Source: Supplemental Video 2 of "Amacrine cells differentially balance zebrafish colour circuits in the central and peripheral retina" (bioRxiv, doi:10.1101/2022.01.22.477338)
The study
The authors image light-driven calcium signals of amacrine and bipolar cells in the eyes of living, immobilised zebrafish larvae (6-8 days old), and ask what inhibition from amacrine cells does to greyscale and colour processing.

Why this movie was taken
It is an example of bipolar cell synaptic terminals, expressing the calcium sensor SyjGCaMP8m, during full-field light steps at four wavelengths (red, green, blue, UV; 2 s on, 2 s off each). Two-photon imaging at 10 frames per s; average-response movie, played at 4x real time. Four panels: left, central retina; right, peripheral retina; bottom, control; top, after injecting gabazine, TPMPA and strychnine to block GABA-A, GABA-C and glycine receptors. Grey values are centred on each pixel's mean across trials: brighter is signal above that mean, darker is below. The central square shows the current stimulus (black: presumably light off). The 160 frames fit one 16 s cycle, but no clock or scale bar is printed.

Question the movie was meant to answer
How do terminals in the two regions respond to each colour step, with and without inhibition?

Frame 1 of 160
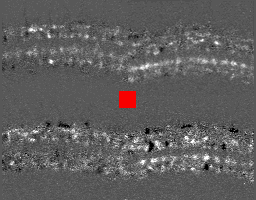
Each glowing spot belongs to the synaptic terminals of bipolar cells, stacked in the two-banded inner plexiform layer. Cones set bipolar voltage, calcium enters the terminal, and ribbon synapses release glutamate onto amacrine and ganglion cells. SyjGCaMP8m therefore reports the presynaptic calcium that drives release. In vertebrate retinas, OFF terminals mostly occupy the outer strata and ON terminals the inner strata, although mixing occurs in larval fish. Amacrine cells feed GABA back onto these terminals and also inhibit one another through GABA and glycine, so the drugs remove both direct feedback and the circuits that control it. Comparing the upper (blocked) and lower (control) panels asks which colour and polarity responses come from the cone-bipolar drive and which are shaped by inhibition.

Red light has just come on, and calcium is already uneven between terminals. Under block, a continuous row of peripheral terminals in the lower band sits above its mean, with scattered active terminals elsewhere. In control, terminals above their mean lie among others well below it, including dark clusters along the upper margin. Because this is the first 0.1 s or so, and the cycle presumably repeats, these levels probably combine early red responses with calcium left from the preceding dark period; one frame cannot separate them.

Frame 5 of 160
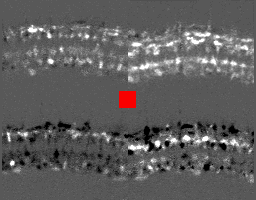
Red light is driving calcium in opposite directions in different control terminals, whereas under block nearly all visible changes are increases. In control, the dark clusters along the upper margin deepen and spread within about 0.4 s in both regions, while a row just below stays high or brightens, most strongly in the periphery. This fits OFF terminals losing calcium as cones hyperpolarise beside ON terminals gaining it, and suggests the upper margin is the outer, OFF-rich side.

Under block, peripheral terminals climb steeply in both bands, the lower-band row from an already high level, so red itself drives that row; central terminals change less and are already peaking. In control, the same peripheral row starts to fall within about 0.2 s and is near its mean by 0.4 s, and many lower-band terminals of the centre also empty to below their mean, on what should be the ON side. Amacrine feedback arriving within a few tenths of a second probably curtails these red responses and pulls some terminals below their mean, though mean-centring of weaker OFF signals under block could also contribute.

The first frame was noisier, so some of its scattered unevenness was probably not biological.

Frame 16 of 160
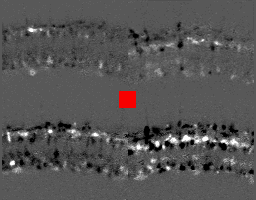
Without inhibition, the response to red is proving transient, while intact circuits hold many terminals in stable, opposed states. Under block, most central terminals fade first, the middle row within about half a second of its peak. In the periphery, the lower-band row and the outer terminals of the upper band decay together over about a second, the row reaching its mean by 1.6 s and the outer terminals dropping below theirs. A deeper upper-band row fades more slowly and still shows a thin line of active terminals. In control, the bright upper-band row stays high and the outer margin stays mostly low, with more low-calcium terminals in the peripheral lower band.

Strong disinhibited entry probably relaxes through calcium clearance, channel inactivation or cone adaptation; amacrine feedback may keep control terminals from this peak and decay. The late dark spots suggest some OFF drive survives the block, initially masked. My earlier idea that feedback generally curtails red responses looks too simple, because the upper control row outlasts its blocked counterpart.

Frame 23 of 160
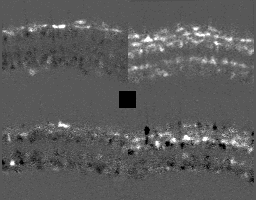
Darkness is now driving calcium into OFF terminals, and without inhibition this response is rapid and widespread in the periphery. Calcium there was drifting down until red ended; then, within about 0.3 s, several rows of the upper band and a thin continuous row in the lower band rise together. In the blocked centre, the surge is almost confined to the outer margin, supporting its identity as the OFF side. Cones depolarise in darkness and release more glutamate, which excites OFF bipolar cells.

In control, suppressed outer terminals have so far mainly recovered toward their mean, with one central cluster overshooting. The bright row fades centrally but persists in the periphery, while much of the lower-band suppression lifts. Amacrine inhibition probably slows or restrains the OFF rebound, especially peripherally; slow calcium clearance could prolong the ON signal.

The blocked peripheral lower-band row, which kept gaining calcium after red came on, now rises again as red goes off, so that depth probably holds ON–OFF terminals or a mixture of ON and OFF cells.

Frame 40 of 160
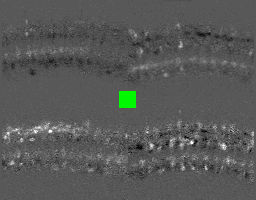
Without inhibition, OFF terminals answer darkness quickly but briefly, while intact circuits let them build and hold the response. Under block, the peripheral lower-band row loses its calcium within about 0.6 s of peaking. The upper band holds longer, then fades to around or below its mean before darkness ends, and the central outer margin also decays. In control, central outer terminals instead keep recruiting neighbours for most of the dark period and stay high, and their swing from light to dark ends about as large as the blocked one. Inhibition therefore seems to change the time course here more than the size. In zebrafish, sustained OFF output depends on GABAergic crossover inhibition from the ON pathway (PMC4848346), so loss of that circuit is the likeliest reason for the run-down; faster channel inactivation under block remains possible.

Green light has just come on, and a thin lower-band row rises in both blocked regions, while control changes are patchier. In the periphery this row lies at the depth that answered both red onset and red offset.

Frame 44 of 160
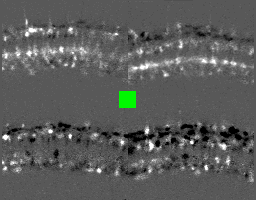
Green light is driving ON terminals strongly where inhibition is blocked, while in intact retina its clearest effect is to empty OFF terminals of calcium. Under block, the lower-band row brightens within about 0.2 s in both regions. In the centre, terminals deeper in that band then climb from below their mean, and an outer cluster rises too, a broader response than red produced there. In control, the central outer terminals that were high in darkness fall below their mean within 0.4 s. Peripheral outer terminals darken earlier and more widely, beside scattered ON terminals that stay high or brighten.

Control forms only a faint, broken lower-band row in the periphery, which peaks within about 0.2 s and is already fading, so amacrine feedback probably cuts that ON drive short almost at once. Cone hyperpolarisation, perhaps reinforced by ON-driven crossover inhibition, would explain the deep OFF suppression. Its weakness under block fits loss of that inhibition, but those terminals had already lost their dark-evoked calcium and had less to lose. The row's quick rise here strengthens the fast-ON reading of its red response.

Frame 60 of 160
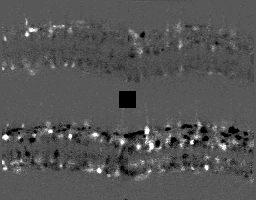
Without inhibition, most ON terminals lose their green response, and they do so in sequence. The central lower-band row is lost within about half a second of its peak, and the peripheral row and upper-band terminals follow around 0.5 s later. A row along the central inner margin, however, still holds about three-quarters of its rise above the preceding dark level, and the outer central cluster about half. In control, most upper-band ON and outer OFF terminals hold opposed states throughout. Many central lower-band terminals quickly empty to well below their dark level and stay there, as some did under red. At that depth blocked terminals only gained calcium, so inhibition does more than truncate an ON response: it probably reverses its sign, giving these terminals an OFF response to green.

Under block, peripheral outer terminals stay below their mean until green ends, so this OFF suppression needs no GABA or glycine crossover and probably comes from the cones; crossover may deepen it in control. As darkness begins, this suppression lifts and a thin central outer row rises, while most control suppression persists.

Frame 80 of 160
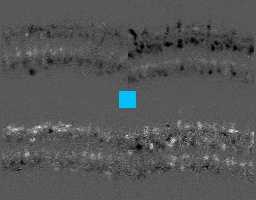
Darkness after green again drives OFF terminals, and without inhibition the response is strong but short-lived. Under block, the outer margin surges in both regions within 0.3 s, more thickly in the periphery. It fades from about 1 s, centre first, and is gone by about 1.7 s. In the centre, two faint rows of regularly spaced terminals, one in each band, also rise and fall within about a second at matching lateral positions, which they did not do after red. Peripheral upper-band terminals just below the outer margin meanwhile sink well below their mean, perhaps settling toward rest between large responses, though they now lie far lower than in the darkness after red.

In control, green-evoked suppression mostly lifts by 0.3 s, and central outer terminals overshoot and stay high until darkness ends, repeating their sustained post-red response. Many bright ON terminals drop toward their mean over the first second.

The blocked peripheral lower-band row, which fired at red offset, shows no clear green-offset rise. Its ON–OFF behaviour therefore appears colour-dependent, so cone inputs alone may give it spectral selectivity, although different cells could share that depth. Blue onset is now starting to raise lower-band terminals, faintly, in all four panels.

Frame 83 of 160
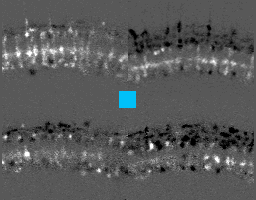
Blue light is exciting ON bipolar cells in both regions, and without inhibition the central response is broad and fast. Under block, central lower-band terminals climb within about 0.2 s, then begin to level off, along with thin vertical processes that cross the upper band and link lobes at several depths. These are probably axons of ON cells that stratify more than once. In the periphery, the lower-band row rises but most of the upper band stays below its mean, whereas red drove it steeply upward. As amacrine inhibition is blocked, this red-versus-blue difference probably originates in the cones and their synapses.

In control, central outer terminals lose their dark-evoked calcium within 0.2 s and then fall below their mean; peripheral OFF suppression is deeper and wider. ON increases are patchier, strongest in a few lower-band terminals, consistent with amacrine restraint.

My "settling toward rest" reading of the blocked peripheral upper band now looks incomplete: its outer terminals deepen slightly under blue, so some OFF drive may add to it.

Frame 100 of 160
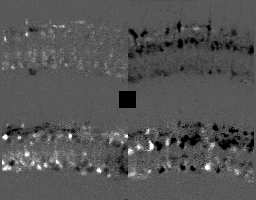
Without inhibition, blue's ON response runs down quickly in the periphery but only partly in the centre, while intact circuits build a slower, lasting one. Under block, the peripheral lower-band row is almost back to its dark level by about 1 s, and the deepest peripheral terminals slip below their mean. The central lower band dims from its peak yet still holds roughly 40–60% of its rise above the preceding dark level when blue ends. In control, the central middle row rises promptly, dips within about 0.7 s and recovers, while terminals along the inner margin gain calcium over most of a second and stay high, as do several peripheral upper-band ON terminals. A peripheral lower-band row peaks within 0.3 s and fades. These dips fit amacrine feedback that acts within a few tenths of a second and then partly relaxes, though slower cone or bipolar drive is possible.

Blocked peripheral upper-band terminals sink through blue to clearly below their preceding dark level, including many that red had excited. Colour opponency of this red-ON, blue-OFF kind therefore survives the block and probably comes from the cones. As darkness starts, outer terminals begin recovering and thin outer rows rise.

My description of patchy, restrained control ON responses came too early: inhibition apparently shapes their timing and selects them as well as limiting them.

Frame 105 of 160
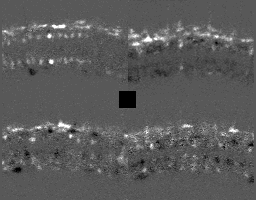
Darkness after blue is driving OFF terminals, and without inhibition it again recruits the paired central rows that answered green offset. Under block, the outer margin surges in both regions within about 0.3 s. In the centre, the two rows of regularly spaced terminals, one in each band, rise together at roughly matching lateral positions, standing out more clearly than after green. Nearly all of these terminals also gained calcium when red came on, so they are not simply OFF cells: their drive probably opposes red to green and blue. They may be paired lobes of one bistratified type, though separate types are possible. Control shows only scattered upper-band terminals and no matched lower row, so amacrine inhibition may hide this drive.

The blocked peripheral row that blue had suppressed mostly recovers within 0.3 s, as expected if blue was acting through the cones. A few terminals in both bands there even overshoot.

In control, central outer terminals swing above their mean, whereas most peripheral ones only recover toward it. Many ON terminals, including the inner-margin ones, lose calcium within 0.5 s, so their sustained blue response reflects continuing drive more than slow calcium clearance.

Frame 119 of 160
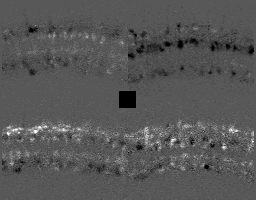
Darkness again exposes the difference in OFF-cell persistence. Without inhibition, the outer-margin surge is mostly gone in both regions within about 0.7 s, and the central paired rows within about 0.5 s. In control, central outer terminals stay high to the end, while the inner margin sinks below its mean.

Under block, peripheral upper-band terminals then empty one after another into a discrete, very dark row. One of them, and a terminal beneath it in the lower band, swing together from high to far below their means in about a second, so they may be lobes of one cell. No light is driving this fall, so it probably reflects calcium clearance as the brief OFF drive ends. The row does not sink as low as it lay under blue, so cone suppression still explains part of its depth then. Yet it ends much lower than in the darkness after red, so rest may not be a fixed level, or red left calcium that cleared slowly.

In the last 0.2 s, regularly spaced blocked central terminals in the upper band and a fainter row deeper down begin rising. The marker still shows dark, but this is probably UV onset.

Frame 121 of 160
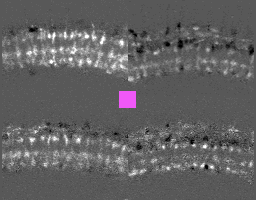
UV light is exciting ON bipolar cells at several depths, and it does so promptly in far more control terminals than the earlier colours did. In the blocked centre, the regularly spaced upper-band row and the middle row climb together, with the inner margin, which began below its mean, close behind; all are bright within 0.2 s. Blocked peripheral lower-band terminals rise more modestly, while much of the very dark row starts to recover, so UV probably drives some of those cells too.

In control, central outer terminals lose their dark-evoked calcium while an upper-band row and much of the lower band brighten. Many of these central lower-band terminals were emptied by red or green, so with inhibition intact they are colour-opponent, whereas blocked ones at that depth gained calcium with every effective colour. Other work in larval zebrafish found such UV-ON, long-wavelength-OFF terminals concentrated low in the plexiform layer and suggested amacrine cells reverse the sign (PMC8669161). In the control periphery, a row at the inner edge of the upper band and the inner margin light up. Strong UV-cone drive probably overcomes amacrine restraint, or outpaces it, although stimulus strength could contribute.

The slow build I attributed to inhibition under blue is therefore not general. The smooth climb supports UV, not darkness, as the cause of the earliest rise.

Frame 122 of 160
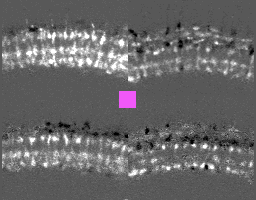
UV drive is still filling central ON terminals in both conditions, so inhibition is not yet holding back the central response. In control, the upper-band row, the middle row and the deeper lower-band terminals each gain about as much calcium in this 0.1 s as in the 0.1 s before, and without inhibition the same depths climb alongside them. Feedback onto these central terminals is therefore too slow or too weak to shape the first rise, so overcoming and outpacing inhibition both remain possible. In the control periphery, terminals along the inner margin and the inner edge of the upper band also keep brightening, but the row at the outer side of the lower band is slowing, perhaps an early sign of feedback there.

Control OFF terminals are meanwhile losing calcium steeply along the central outer margin, and more patchily in the periphery. Their fall runs nearly in step with the deeper ON rise, so the cones' drop in glutamate release could suffice, although fast ON-driven crossover inhibition cannot be excluded.

Under block, more of the dark peripheral row recovers and thin upper-band rows pass their mean, strengthening the case for UV drive there, although a few terminals stay low.

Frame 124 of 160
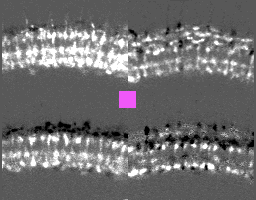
Without inhibition, UV-driven calcium is still spreading through the central ON terminals, and in intact retina ON gain and OFF loss advance together. Under block, the middle row and inner margin keep filling over 0.2 s until they nearly merge, although display saturation hides their peaks. In control, central lower-band and upper-band ON rows keep rising while outer suppression joins into an almost continuous dark strip, and peripheral OFF suppression deepens in a band just outside the bright ON row. The control OFF cells had more dark-evoked calcium to lose, so cone hyperpolarisation and calcium clearance could explain much of this fall; crossover inhibition may add to it.

One control row breaks ranks: at the outer side of the peripheral lower band, calcium stops rising within about 0.3 s of UV onset and turns down, while its blocked counterpart climbs steeply. It was just as brief under green and blue, so amacrine feedback probably cuts this row short whatever the colour.

Blocked peripheral upper-band terminals climb in several thin rows, and most of the dark row has recovered, some of it passing its mean. Lower-band terminals there rise about as much, while a few outer ones stay low, probably OFF cells.

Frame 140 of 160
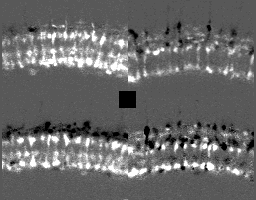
Without inhibition, UV calcium is sorting into transient and sustained ON terminals, whereas intact circuits hold their pattern almost unchanged. Under block, the peripheral row at the outer side of the lower band fades within about 0.8 s, and the thin upper-band rows sink more gradually toward their mean. Terminals at the inner edge of the upper band and along the inner margin persist, some joined by vertical processes, probably axons of bistratified ON cells. The periphery thus comes to resemble control, so this sustained drive probably comes from cones, while amacrine inhibition normally keeps the transient companions small and brief.

In the blocked centre, the middle row declines most and the inner margin least, though saturation may hide some decay. As under blue, central ON terminals can hold calcium without inhibition, so run-down is not a general result of the block.

Control outer terminals stay suppressed until the light ends, and several blocked peripheral ones deepen, supporting cone-driven OFF suppression. As darkness begins, the control central strip starts to break up and a thin blocked central outer process brightens, perhaps the first OFF recovery.

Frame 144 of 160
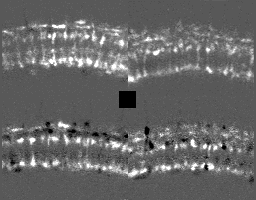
Darkness after UV is switching OFF terminals back on while ON calcium clears more slowly. Without inhibition, the thin central outer process I tentatively called the first OFF recovery brightens and is joined by others into a discontinuous row along the margin, confirming that reading. Blocked peripheral outer terminals lose their suppression within about 0.2 s, and several thin rows then rise modestly. This OFF drive needs no release from GABA or glycine inhibition, so it probably comes from depolarising cones.

In control, one central outer cluster climbs from below its mean to far above it within 0.2 s while its neighbours stay dark. Most peripheral outer terminals merely recover, and a vertically linked pair, probably lobes of one cell, stays low. OFF types probably differ in cone input or local inhibition.

Control central middle-row terminals drop toward their mean within 0.4 s, whereas the upper-band and inner-margin ON rows persist, shrinking slightly. Their larger calcium load probably takes longer to clear, and saturation hides its early fall. Blocked central ON terminals fade similarly. The paired-row terminals that rose after green and blue were excited by UV onset, so they may have no UV-offset response, and their fading ON calcium would mask a small one.

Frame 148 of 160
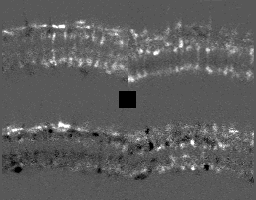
Inhibition now appears to help intact circuits end the UV response, most clearly in the periphery. In control, upper-band and inner-margin ON terminals, still bright 0.4 s ago, fall smoothly and together to near their mean, while the middle row sinks below it; a few peripheral ON terminals outlast them. Under block, the peripheral inner-edge and inner-margin rows lose only about a third of their signal over the same 0.4 s and keep well over half of their UV level, against about a quarter in control. Blocked central ON terminals dim nearly as fast as control ones but retain more, roughly a quarter to a third of their response. Some of the slow terminals were only moderately bright, so calcium load, my earlier explanation, seems insufficient. Without crossover or feedback inhibition, ON terminals probably stay depolarised longer, although normalisation may differ between panels.

OFF drive continues in both conditions. The control central outer cluster stays high as its neighbours recover and form a longer active row, though some terminals just beneath stay suppressed. The blocked outer margin holds, and a few peripheral upper-band terminals brighten. No paired-row rise like those after green and blue appears, but ON calcium was still high at the time they would have peaked, so a small one could be hidden.

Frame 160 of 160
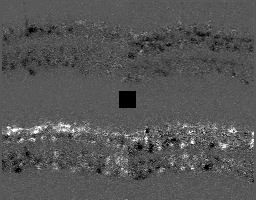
Without inhibition, the UV response finally runs down and OFF drive goes with it, while intact circuits keep OFF terminals active to the end. Under block, the central outer margin and ON rows fade together to near their mean by about 1.4 s after UV, and the peripheral ON rows follow a few tenths later. Peripheral upper-band terminals again sink into a dark row in darkness, which fits clearance toward rest.

In control, the central outer margin stays high and broadens, as terminals beneath it escape suppression over about a second and some pass their mean. Part of the central lower band also recovers. Such slow recruitment could reflect waning amacrine inhibition, though the cells' own recovery could also explain it. Many peripheral terminals hold fixed high or low levels.

The blocked peripheral lower band ends dim, so if the cycle repeats, carryover cannot explain its brightness at red onset, favouring a fast ON response. Control outer terminals, however, end high yet began partly low, so the loop may not join seamlessly; the last frame is also noisier.

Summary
Cones drive bipolar cells, and calcium entry into their terminals triggers glutamate release; amacrine cells normally inhibit those terminals and one another. With inhibition intact, red (about 0-2 s) and green (4-6 s) emptied many outer, OFF-type terminals of calcium, and also many central lower-band terminals, while scattered ON terminals rose. Blue (8-10 s) suppressed OFF terminals, while central inner-margin ON terminals built up slowly and held. UV (12-14 s) promptly lit several ON layers, including many central lower-band terminals that red or green had emptied. In darkness, central OFF terminals stayed high to the end of each period.

Under block, red, green and blue drove larger, more continuous rows of ON terminals. These ran down within 1-2 s in the periphery, but the deep central terminals kept part of their green and blue responses. OFF surges were brief after every colour, though about as large as control in the centre. UV filled nearly the whole central plexiform layer, and its response outlasted control after the light went off, most of all in the periphery. Amacrine inhibition therefore probably selects and times cone-driven signals, reverses some of them in the central ON layers, sustains OFF signals and helps end the UV response. ON and OFF polarity, and strong colour opponency in the peripheral upper band, survive without it.

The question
The movie answers partly. In control, central terminals show sustained dark-evoked OFF signals and strong ON responses to UV (frames 119, 124); peripheral terminals show wider OFF suppression to green and blue and patchier ON responses (44, 100). A lower-band peripheral row answers each colour but is cut off within about 0.3 s (44, 83, 124), fitting fast amacrine feedback. Under block, red raises the periphery most (5), green and blue raise lower-band rows in both regions (44, 83), and UV dominates the centre (124). ON and OFF responses both persist, so neither needs GABA or glycine inhibition. OFF responses lose their persistence (40, 119), as expected if they are sustained by GABAergic crossover inhibition (PMC4848346). About half of control central lower-band terminals changed sign with colour against none under block, whereas in the peripheral upper band about half did under block and about a third in control. Mean-centring and saturation prevent firm amplitude comparisons, and one example per condition cannot show variability.

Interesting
1. Two spaced central rows under block rise together after green and blue go off (frames 64, 105), not after red, and nearly all the same terminals rise when red and UV come on (5, 122). They could be lobes of one bistratified, colour-opponent type whose drive inhibition mostly hides. Fairly sure of the event, unsure of identity. Test: image sparsely labelled single cells and ablate cone types.

2. The blocked peripheral lower-band row rises to red onset and offset (5, 23), but to green and blue only at onset (44, 80, 83, 105). Cone inputs alone may give colour-dependent ON-OFF behaviour, or different cells may share that depth. Fairly sure of the pattern. Test: single-terminal imaging with intensity-matched steps in several orders.

3. Many control central lower-band terminals empty to red or green (16, 60) but fill to UV (124), while blocked terminals at that depth only gain calcium with light. Amacrine cells may reverse the sign of long-wavelength input onto UV-driven ON cells, as proposed from other recordings (PMC8669161). Fairly sure of the pattern, moderately sure of the cause. Test: block each receptor separately and image the same terminals before and after, in several fish.

